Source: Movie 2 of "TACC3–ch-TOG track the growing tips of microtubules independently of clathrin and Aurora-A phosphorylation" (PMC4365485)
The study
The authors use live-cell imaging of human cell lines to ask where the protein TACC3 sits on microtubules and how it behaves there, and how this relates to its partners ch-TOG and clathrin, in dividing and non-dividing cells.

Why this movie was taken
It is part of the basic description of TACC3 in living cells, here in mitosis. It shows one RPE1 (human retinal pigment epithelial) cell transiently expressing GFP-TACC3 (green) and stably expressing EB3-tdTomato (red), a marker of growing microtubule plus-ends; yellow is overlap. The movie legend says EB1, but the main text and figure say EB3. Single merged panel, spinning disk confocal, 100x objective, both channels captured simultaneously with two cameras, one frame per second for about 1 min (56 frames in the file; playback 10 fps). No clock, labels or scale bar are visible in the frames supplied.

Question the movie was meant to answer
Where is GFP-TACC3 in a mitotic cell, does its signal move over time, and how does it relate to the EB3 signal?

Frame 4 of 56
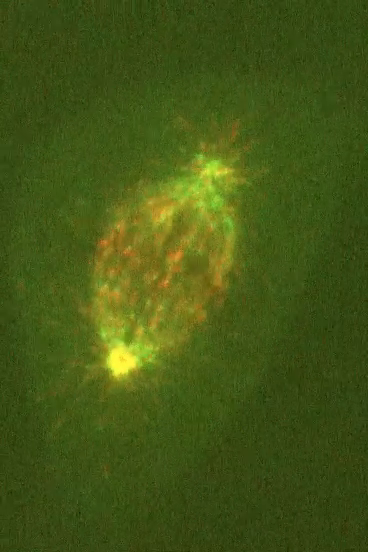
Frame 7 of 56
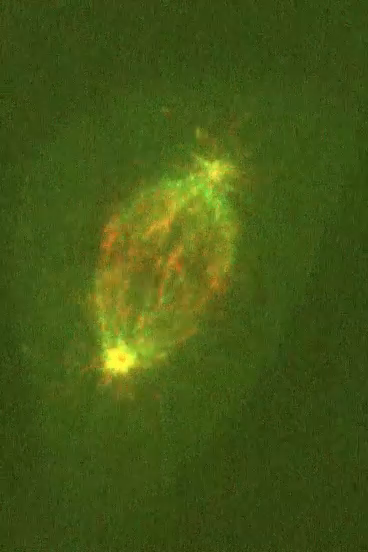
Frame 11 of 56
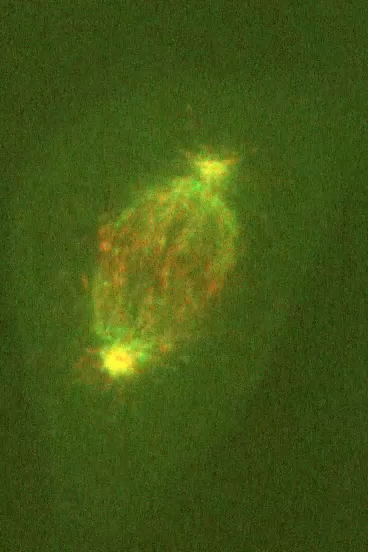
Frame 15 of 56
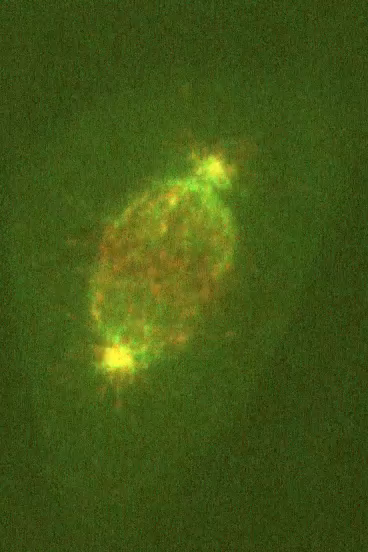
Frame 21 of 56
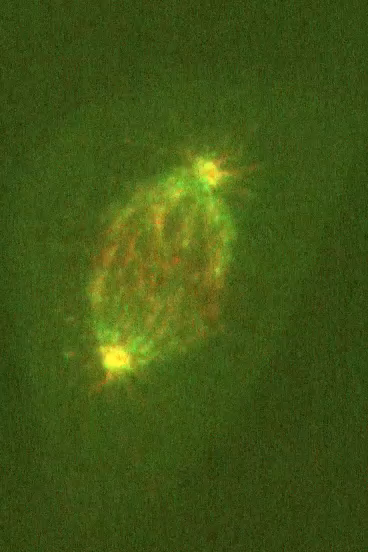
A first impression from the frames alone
TACC3 lies slightly ahead of EB3 on growing tips. Frames: moving EB3 spots have a local TACC3 rise that tends to lie on their leading side, whichever pole they leave. In frames 7-8 a small TACC3-rich spot also caps the end of the central EB3 streak that faces the brighter pole; the growth direction of that streak is not proven. Known: ch-TOG reaches beyond EB proteins at microtubule ends and binds TACC3. Inference: TACC3 may sit with ch-TOG at the extreme tip rather than on the EB cap. A fixed camera offset would displace the signal in one image direction only, so the same order on tips from opposite poles argues against it. Compression and channel mixing leave the distance unknown.

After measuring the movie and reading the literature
TACC3 rides just ahead of EB3 tips
In one dividing human cell, outward-moving TACC3 signal ran slightly ahead of the growth marker EB3 in both halves of the spindle, as the movie's own paper already reports.

Growing microtubule ends carry an EB3 cap. The first reader saw TACC3 slightly in front of that cap inside one metaphase spindle and proposed that it travels with ch-TOG at the extreme tip.

The evidence against comes first. Following single EB3 spots, 15 of 23 tracks had TACC3 ahead. But the same paths read at other times gave almost the same shift, matching or exceeding it in 12 of 40 draws. Tracks alone therefore do not establish the claim in this cell, although that control may include later tips on the same fibres. The reader's own example fails: the green spot beside the central streak stays put until frame 14, and those frames are the most smeared by compression.

A sharper test separates signal by its direction of motion in the same place. Standing gradients or a camera offset would shift outward and inward motion alike; a tip-leading protein would not. Outward-moving signal has TACC3 ahead in 26 of 26 lines, 13 in each half-spindle, by 1.2 px, while inward-moving signal is slightly reversed at -0.2 px. With frames shuffled, both directions give the same 0.4 px, which shows a real bias but no directional difference. The lead remains without the smeared frames (26 of 26 lines). The lines are neighbours in one cell, and the long EB3 tail may supply part of the shift, so I claim forward order and no distance.

In the interphase movie 71 of 84 tracks have TACC3 ahead, and the time-shifted control never matched it in 40 draws. The line test there was near zero (22 of 40 lines), using a guessed centre and showing little outward preference.

The cause is untested in this movie. The paper supplies it: mutants that cannot bind ch-TOG lose tip tracking in interphase and anaphase, and tracking survives loss of EB1 and EB3 in interphase. Its model places TACC3-ch-TOG at the distal tip. Extending this to metaphase tips is inference.

Nothing here is new. The title of Fig. 1 states that TACC3 runs ahead of EB3, the text says so for interphase or mitotic cells, and mitotic kymographs sit beside this very cell. The nearest other paper I opened puts ch-TOG about 100 nm beyond EB1 in HeLa cells. What is left is one direction-resolved measurement in one metaphase spindle, which agrees with the authors.

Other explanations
1. Fixed camera offset (0.03): both half-spindles give green ahead along opposite image directions, 13/13 lines each. 
2. Standing TACC3/EB3 gradients along the fibres (0.1 as the whole cause): real as a bias, 0.4 px in shuffled frames, and probably part of the track result. It cannot explain opposite signs for outward and inward motion in the same place. 
3. Compression and shared detail (0.05 as the whole cause): makes single false examples such as frames 7-8, but the lead persists in frames 13-56. 
4. Comet shape rather than peak separation (0.3 as a major part): EB3 has a long rear tail, and full-resolution mean peaks nearly coincide; my shift measures cannot separate the two. The paper's raw interphase data do show separated peaks.
5. TACC3 on the EB3 cap itself (0.05): contradicted by the paper's EB1/EB3 depletion in interphase.

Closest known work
PMC4365485 (opened): same cell, same claim in words and kymographs; quantified in interphase only. PMC3520847 (opened in passages): ch-TOG protrudes about 100 nm beyond EB1 comets in interphase HeLa; same order for the partner protein, not TACC3, not mitosis. Nwagbara et al. 2014 (not found in the open collection, not opened; cited): xTACC3 500 nm ahead of EB1 in Xenopus growth cones. Maurer et al. 2014 (not opened; cited): XMAP215 ahead of EB in vitro. PMC5312526 (not opened; abstract): TACC3 as a +TIP in axons. Left as new: only a direction-resolved measurement in one metaphase spindle.

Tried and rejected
Comet tracks as proof in the mitotic cell: withdrawn, null as large in 12, 17 and 6 of 40 draws for the three tracking channels. Frames 7-8 cap: rejected. Late-frame weakness of EB3-tracked comets (10/17 after frame 13 against 5/6 before): not seen in the motion test. Scrambled-order tracking null: only 3 tracks per run. Colour unmixing in the mitotic movie: non-physical crosstalk (-0.96), its 0.23 px not relied on. Whole-frame registration: uninformative, shared detail. Interphase line test: near zero (0.1 px, 22 of 40 lines), guessed centre and almost equal outward and inward power. First version of the motion test returned no output. Nanometre conversion: not attempted.

